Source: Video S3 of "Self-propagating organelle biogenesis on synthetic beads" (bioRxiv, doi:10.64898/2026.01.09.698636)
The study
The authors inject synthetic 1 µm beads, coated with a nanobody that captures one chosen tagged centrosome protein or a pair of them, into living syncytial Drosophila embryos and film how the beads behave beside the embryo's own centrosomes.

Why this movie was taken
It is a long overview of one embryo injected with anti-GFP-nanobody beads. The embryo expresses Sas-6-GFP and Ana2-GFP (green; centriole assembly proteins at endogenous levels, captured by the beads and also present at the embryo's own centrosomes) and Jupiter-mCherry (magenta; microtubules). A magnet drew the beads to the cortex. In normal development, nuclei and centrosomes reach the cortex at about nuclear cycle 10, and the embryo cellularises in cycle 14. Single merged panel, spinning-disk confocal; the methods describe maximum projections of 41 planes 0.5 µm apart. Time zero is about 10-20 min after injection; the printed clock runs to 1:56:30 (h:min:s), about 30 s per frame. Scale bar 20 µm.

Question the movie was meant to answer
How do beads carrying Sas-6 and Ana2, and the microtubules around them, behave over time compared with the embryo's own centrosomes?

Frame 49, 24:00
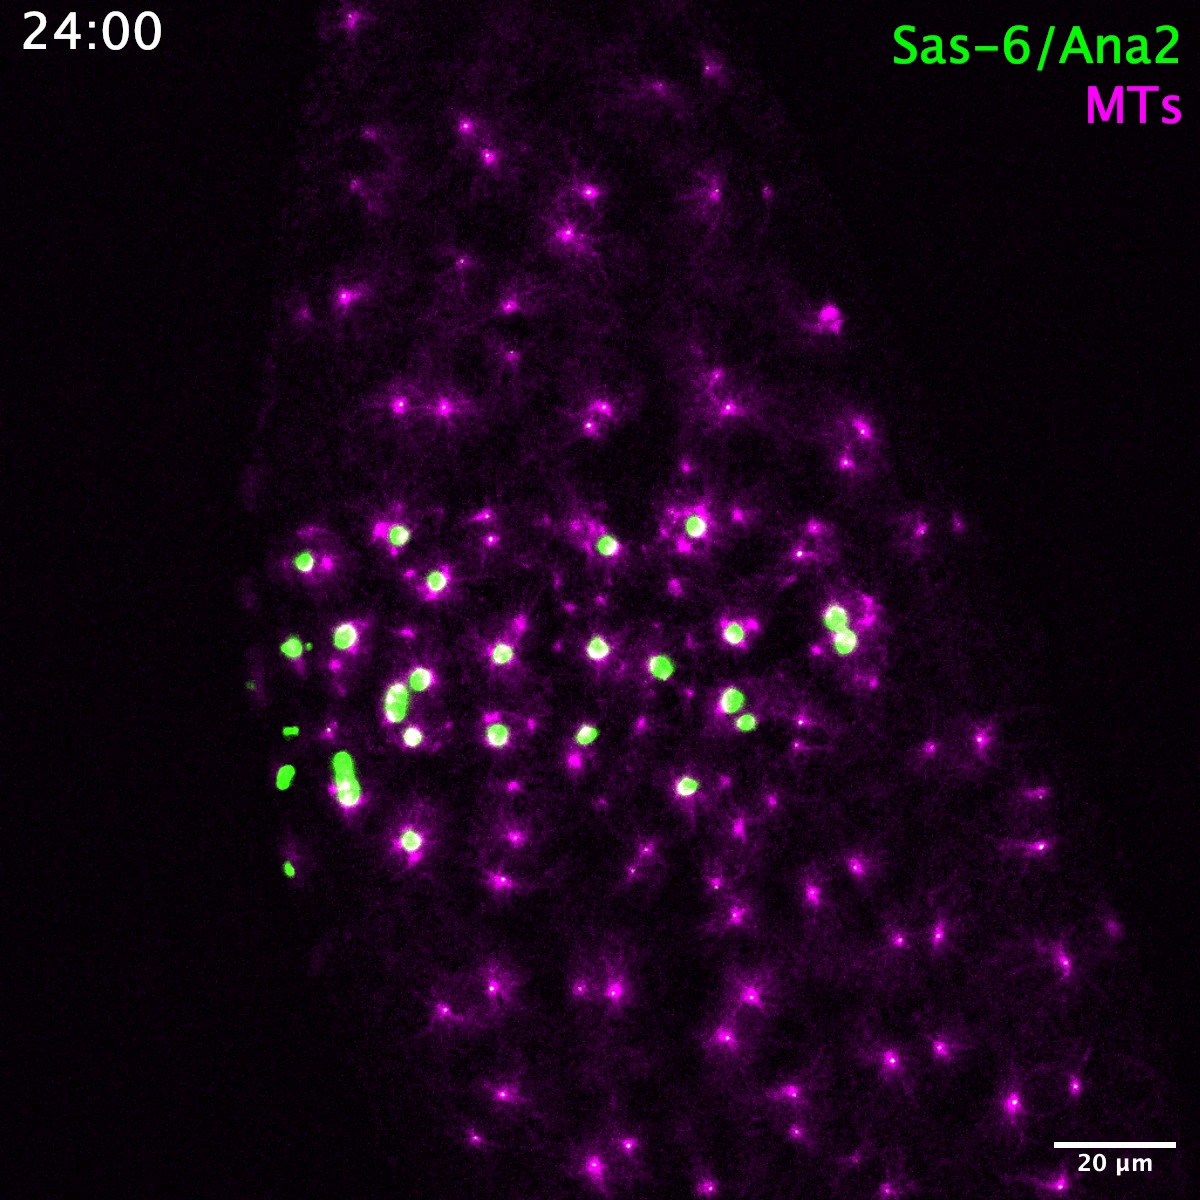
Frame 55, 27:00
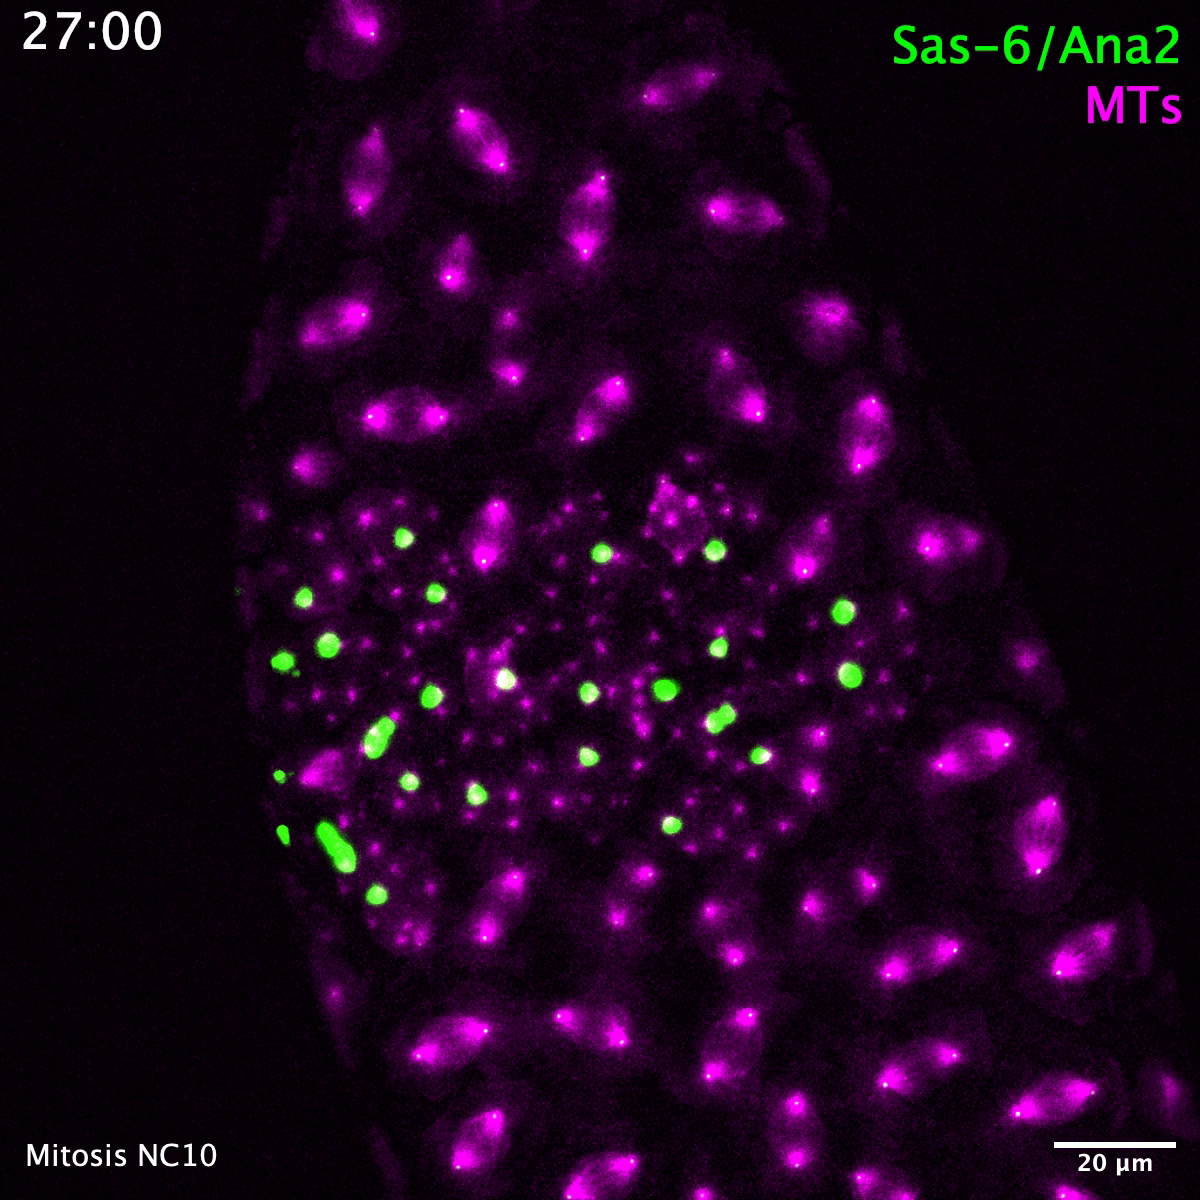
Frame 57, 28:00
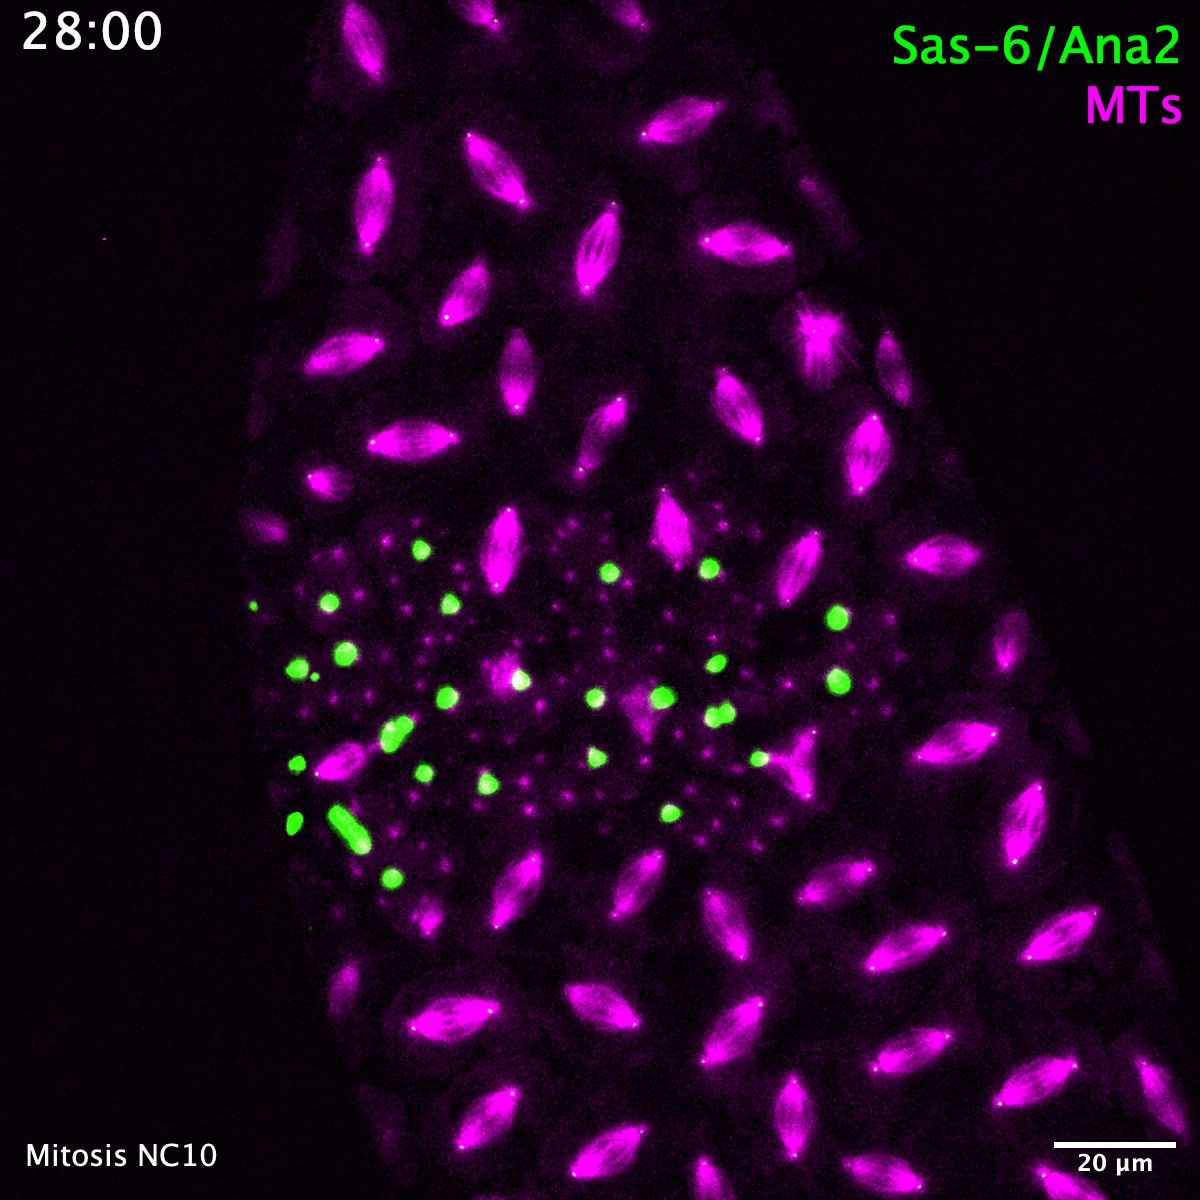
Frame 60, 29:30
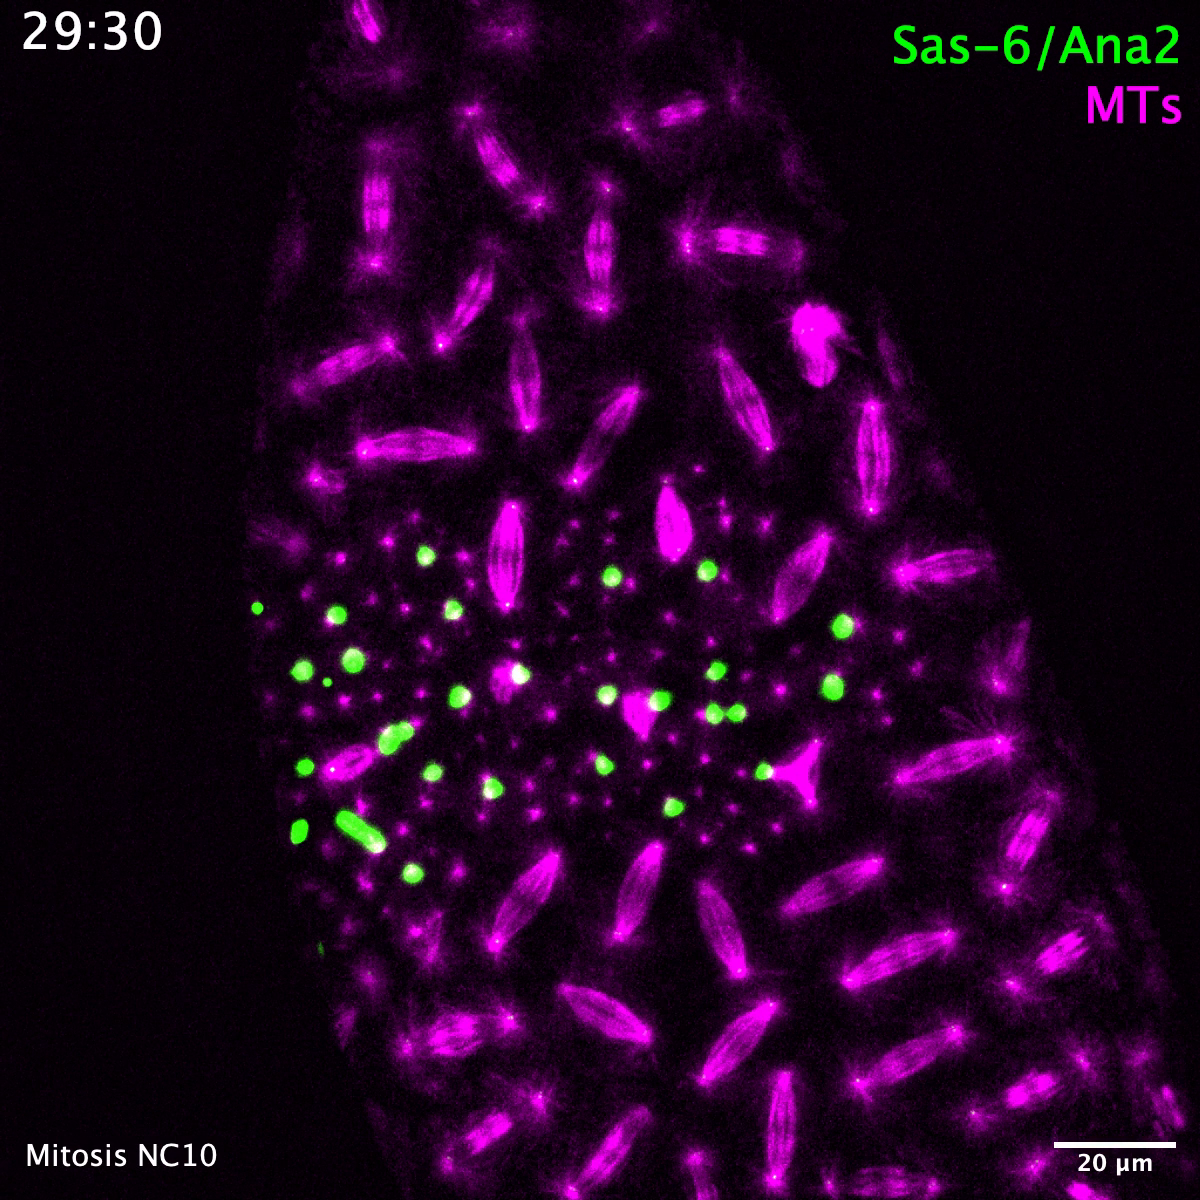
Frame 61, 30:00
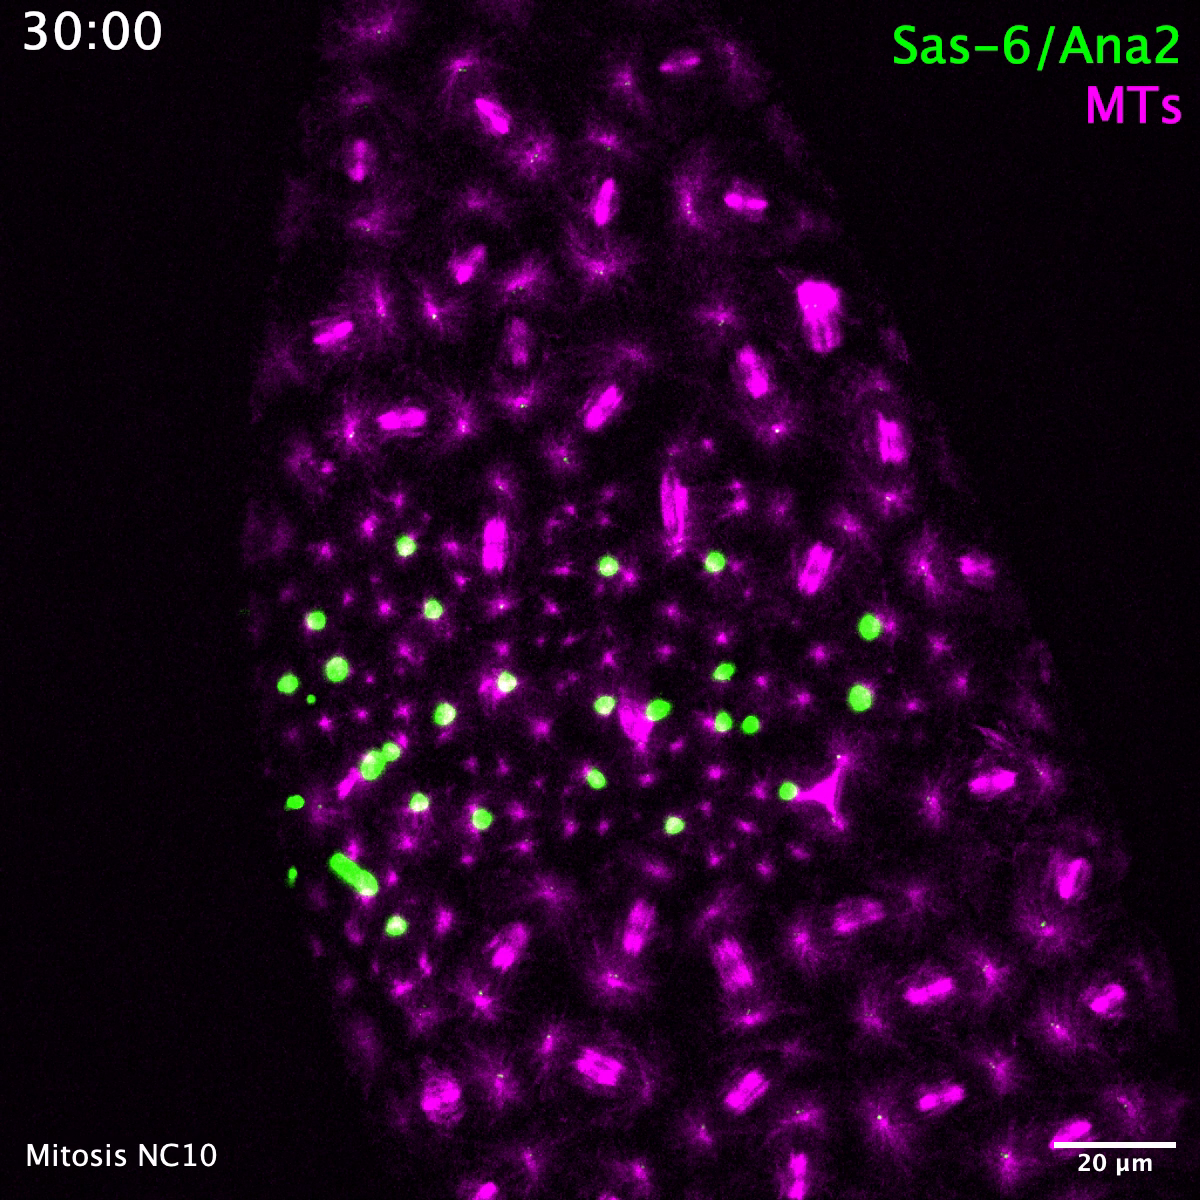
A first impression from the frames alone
Bead-derived organisers gain Jupiter first and a Sas-6/Ana2 core later. Seen: small Jupiter foci leave several beads from about 15:30-16:30, mostly without an obvious Sas-6/Ana2 dot. By the notes' counts, about a quarter have a central dot at 30:30, nearly half at 32:00 and two thirds or more at 36:00, and the dots brighten. Established: a normal centrosome builds the centriole first, which then recruits pericentriolar material. Inference: shed pericentriolar-like fragments may nucleate centriole-like cores de novo, reversing the usual order. Alternatively each fragment carries a sub-detection Sas-6/Ana2 seed that grows. Either would make the particles, not the beads, the real product of the experiment.

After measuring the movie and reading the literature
Bead-born microtubule stars gain visible centriole cores later
Small microtubule stars leave protein-coated beads in a fly embryo before a centriole-protein dot can be seen in most of them; by the next cell cycles most stars near the beads have one, at least four followed stars gained it and others did not, and the authors already report this as particles born immature.

The decisive tests, a PCM marker and raw green data at the moment of release, cannot be run on these movies: beads mask green at their surface and only compressed merges exist. My own test for a hidden seed was inconclusive.

When beads carrying Sas-6 and Ana2 meet the cycling cortex, they throw off small microtubule stars. An ordinary centrosome has a bright Sas-6/Ana2 dot at its heart; most new stars do not. Of foci near beads, 2-8% had a dot in frames 34-48, 21 or so of 111 (19%) at frame 54, 62% of 149 at frame 73 and 92% of 259 at frame 120. Far, mostly endogenous foci were already 73% dotted at frame 54, so this is not focus or gain. The observation stands.

Do single stars gain a dot? Thirteen tracks were long enough. Four inspected ones (54, 334, 20, 1) stay single and go from 4-9 to 24-85 grey levels; four never gain one. Of the other five, one is a spindle pole, one was dotted at the start and three were not inspected. Most tracks broke, so the maturing fraction is unknown.

The reader offered reversed order or a hidden seed. Averaged green before the dot is higher in three of four gainers in frames 54-60, but track 54 overlaps the non-gainers, and frames 50-53 show no difference. The seed view rests on the paper: Plk4 is required, Sas-6 and Plk4 dots on Asl beads mark where particles emerge, and beads that recruit no PCM still make particles. Those are Asl beads; extending this to Sas-6/Ana2 beads is inference.

The paper already reports the phenomenon. Text, Fig S3 and Video S6 say particles are born with variable, sometimes essentially undetectable, Sas-6/Ana2 while organising microtubules; some accumulate more and duplicate, others dissipate. I did not find the population curve there.

One hint remains. In the Plk4 RNAi movie S15, two free foci could be followed away from one bead (about 10:30-14:00) with green at background, while endogenous dots mostly read 126-243. The two beads marked by the authors shed none that I saw, Asl-delta-Plk4 beads shed none obvious, and a core under about a tenth of normal would be missed. Incomplete knockdown or bundled microtubules could explain it.

Verdict: real and already described; reversed order is unlikely but not excluded for these beads.

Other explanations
1. True reversal: a seedless PCM fragment builds a core de novo. For: microtubules visible before the dot; track 54 shows no green above non-gainers beforehand. Against: Plk4 requirement, Sas-6 dots on Asl beads before release (by eye), CLiPs without bead PCM. Not excluded for Sas-6/Ana2 beads; 0.1.
2. Two populations, with Plk4-independent fragments that never gain a core. For: in S15, 2 free foci followed off 1 bead over about frames 22-29; free-focus green -0.3 to 19.7, local null 99th percentile 18-24, endogenous dots mostly 126-243; 4 of 13 main-movie tracks stay dotless. Against: no such foci seen leaving the two asterisked beads in S15; one embryo; RNAi may be incomplete; microtubule bundles possible; null too noisy to exclude a core under about 10% of endogenous. Asl-delta-Plk4 beads in S16 showed no obvious shed foci by eye, which counts against it. 0.25 as a substantial part.
3. Endogenous centrosomes entering the zone. Against: 4 tracks gain dots while single; 1 of 13 (266) did fit it. 0.05 as main cause.
4. Focus, gain or compression. Against: controls above. 0.03.

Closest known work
Nearest: the source preprint's Fig S3 and Video S6, opened; same beads, proteins and delayed gain. Left as new: only the population curve, and an untested hint from S15.
PMC7328145, passages opened: Sas-6/Ana2 aggregates form without Plk4 and recruit PCM and MTs; overexpression, no beads, made of Sas-6/Ana2 from the start.
PMC6398482, passages opened: Plk4 condensates make acentriolar MTOCs in Xenopus extract; Plk4-driven, no beads, no later core in the passages read.
Abstract only, so leads: PMC4542290 (outer PCM disperses without PLP), PMC1885955 (de novo centrioles in flies), PMC6559791 (pericentrin recruits SAS-6).

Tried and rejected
Far-focus comparison in frames 56-64: spindle bodies counted as foci. Automatic fates: links break too often. Track 266: spindle-pole confound. Hidden-seed averaging: inconclusive, gainers and non-gainers overlap. First S15 pass: mostly noise, redone with null and endogenous control, where the null is still noisy. S6 fractions mix endogenous and bead-born foci and are not monotonic. First detection script crashed. Not run: raw channels, PCM markers, electron microscopy, knockdown check.

